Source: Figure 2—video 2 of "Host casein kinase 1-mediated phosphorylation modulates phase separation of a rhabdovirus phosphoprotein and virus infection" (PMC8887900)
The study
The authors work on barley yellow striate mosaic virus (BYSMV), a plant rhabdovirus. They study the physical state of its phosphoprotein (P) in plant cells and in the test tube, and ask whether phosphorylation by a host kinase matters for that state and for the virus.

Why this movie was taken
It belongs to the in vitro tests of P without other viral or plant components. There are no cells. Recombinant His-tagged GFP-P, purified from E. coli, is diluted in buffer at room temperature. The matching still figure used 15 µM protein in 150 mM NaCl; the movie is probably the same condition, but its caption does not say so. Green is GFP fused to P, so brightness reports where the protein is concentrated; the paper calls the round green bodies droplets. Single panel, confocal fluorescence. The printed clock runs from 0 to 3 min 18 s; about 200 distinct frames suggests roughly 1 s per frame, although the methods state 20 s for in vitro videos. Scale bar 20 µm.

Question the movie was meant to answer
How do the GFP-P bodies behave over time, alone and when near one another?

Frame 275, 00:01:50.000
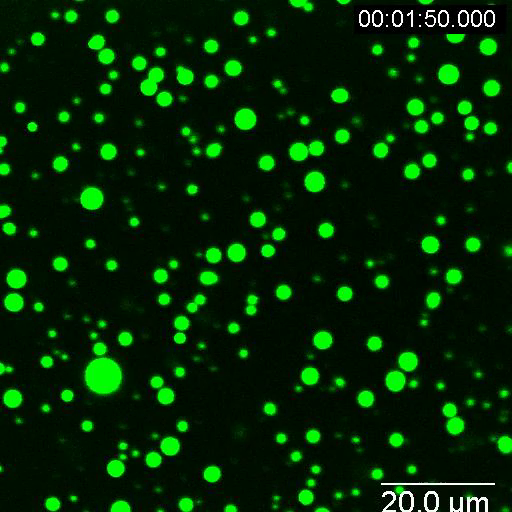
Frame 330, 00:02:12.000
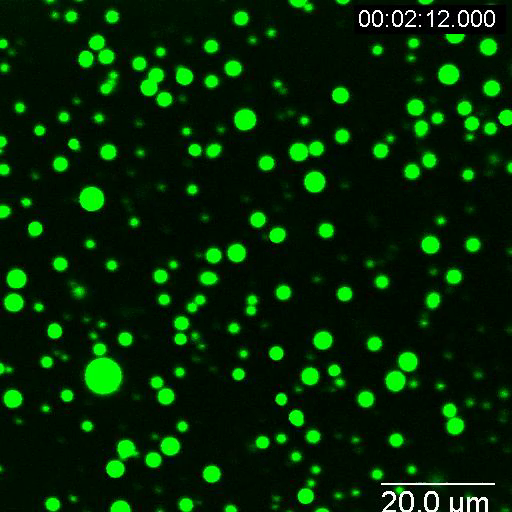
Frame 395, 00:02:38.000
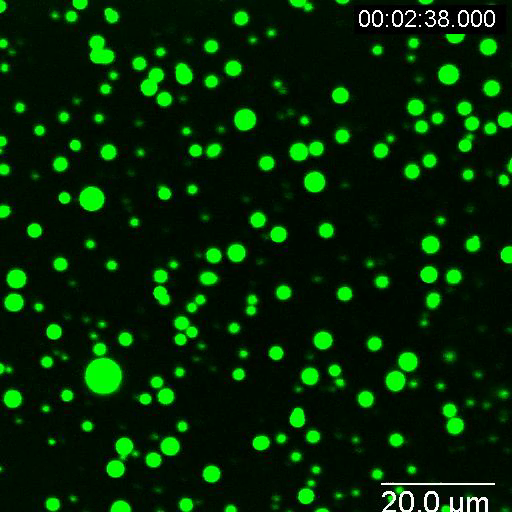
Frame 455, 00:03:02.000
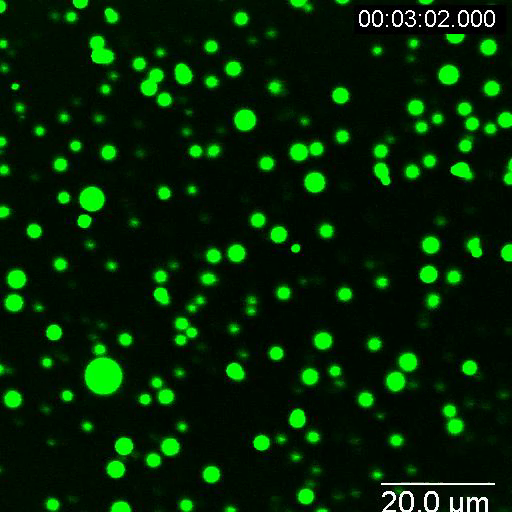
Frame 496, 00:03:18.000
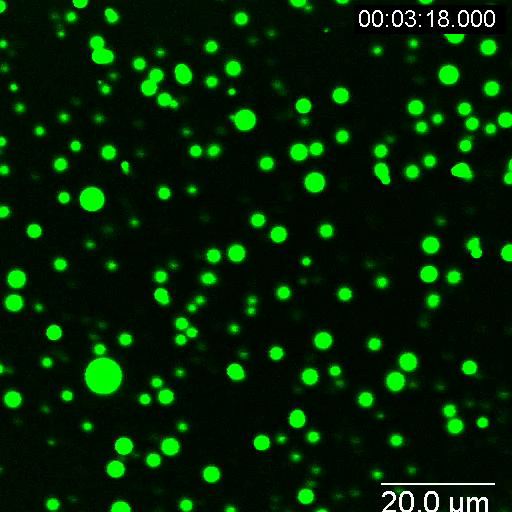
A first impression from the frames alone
Late composite bodies keep tails and corners, as partly arrested material would. Seen: an elongated small body appears at 170 s, and a tailed body stands at that site by 174 s. An angular body forms nearby by about 180 s. Both smooth only slightly and keep a tail or corner to 198 s, while round droplets around them are unchanged. Known: in a uniform liquid, narrow tails and sharp corners should relax before the whole body does. Inference: some P arrives stiff, with a skin, or as an adhesive cluster that fuses only partly. Landing on small droplets already fixed to the glass could also hold the outline out of shape. The angular body appears to cover the site of an earlier faint settled droplet, which supports that alternative.

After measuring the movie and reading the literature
Late viral protein droplet mergers round more slowly
In one test-tube movie of a plant-virus protein, droplets that meet in the first 100 seconds mostly merge into a ball within 20 seconds, while most of those that meet near the end are still lumpy 20 seconds later; whether the material itself stiffens is untested, and overlap at different heights explains part of it.

First, what does not hold. That late mergers stop is not shown: 4 of 10 late mergers keep over half of their elongation after 20 s, against 1 of 15 early (p=0.12), and three other versions of the comparison also fail. No z-stack, half-bleach, fresh field or second recording exists here, so the cause is untested.

What is seen is this. The phosphoprotein of this plant rhabdovirus forms droplets by itself, and the movie was used to show fusion. The two bodies that the first reader named do keep a tail and a corner. The tailed body goes from aspect ratio 1.94 to 1.74 in its last 24 s or so; the angular one drops at contact and then creeps, 1.57 to 1.41. A third body beside them does not round, but one of its lobes is out of focus.

Compared with other mergers in the field, late ones round more slowly. Over 20% of the elongation is left at 20 s in 9 of 10 that began after 130 s and in 4 of 15 that began before 100 s (medians 38% and 8%, p=0.0006). The difference survives without the three bodies above (7 late mergers, p=0.004) and three thresholds. It is weaker in an automatic list (6% against 31%, p=0.017), which is contaminated by touching pairs. Two mergers at 120-122 s were still fast, and one at 30 s stalled. Fig. 2F matches, by eye, a fast merger at 54 s.

Sticking to the glass was tested by how long each site had been occupied. That correlates weakly, and contact time still predicts the outcome after allowing for it (partial rho 0.59). Glass that grows stickier overall is not excluded. Overlap in height is real in two of the three bodies, and focus drifts: bright area of round neighbours falls to 0.74 by 190 s, so they were not unchanged. Only 3 hand-picked late mergers precede 150 s, before the largest loss.

Ageing, or stiffening by imaging light, is therefore my best guess, at about 0.45. The incomplete recovery after bleaching in the paper is compatible. The idea of stiff clusters arriving has no statistical support.

Rabies virus P passing from liquid to gel over hours is the nearest known result that I opened. What would be new is slower merging within minutes, in another rhabdovirus P, in one movie. The figures of purified droplets that I opened (Figs 2 to 5 and supplements) contain no time course of fusion other than Fig. 2F.

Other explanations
1. Droplets overlapping or stacked at different heights, or held by settled droplets. For: third body has one lobe blurred; angular body covers a settled droplet; neighbours defocus while late bodies do not. Against: the tailed body's lobes are equally sharp; 6 of 7 other late mergers are also slow. About 0.3 as main cause; a likely contributor in 2 of the 3 bodies.
2. Pinning to the glass, growing with residence. For: weak correlation with time at the site (rho 0.33, p=0.09), and the early stalled pair. Against: contact time still predicts after allowing for it (partial rho 0.59). Among 11 mergers at sites occupied 20 s or less, the 5 before 60 s and 2 at 120-122 s keep 3-24%, and the 4 after 130 s keep 28-88%. Glass that becomes stickier with time is not excluded. About 0.2.
3. Focus, threshold or compression alone. Against: p 0.0006, 0.0006 and 0.005 at thresholds 150, 200 and 235, and present up to 150 s, though on few mergers. About 0.05.
4. Light-induced stiffening against spontaneous ageing: not separable, since time and light dose rise together.

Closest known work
Nearest, opened by passages: PMC9767369. Purified rabies virus P forms droplets that fuse to spheres; FRAP is almost complete under 1 h and nearly abrogated after 3 h, called a liquid-gel transition. Same: a rhabdovirus P alone ageing in vitro. Left as new: another rhabdovirus P, no crowding agent named in the passages read, minutes instead of hours, and read from mergers; but cause untested here.
PMC8924231 (opened by passages): simulations where maturation faster than coalescence leaves aspherical condensates; cites reduced fusion on ageing. No viral protein.
PMC12817906 (opened by passages): fish rhabdovirus P in a liquid-solid transition with host TBK1 and IRF3.
Search openings only: PMC12366689, PMC11788481 and PMC7360371, PMC11258780.

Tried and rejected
Arrest as the late outcome: four comparisons, none significant, so dropped from title and claim. Residence on the glass as sole cause: weaker than contact time. Size: no significant-looking correlation. Stiff clusters arriving: no difference in moving bodies, with a detector that missed two seen cases. First automatic lists mixed touching neighbours with mergers. FRAP droplet shape: 1.07 to about 1.01 at threshold 100 but not at 180, so not used. No direct match in a search for light-hardened GFP condensates.

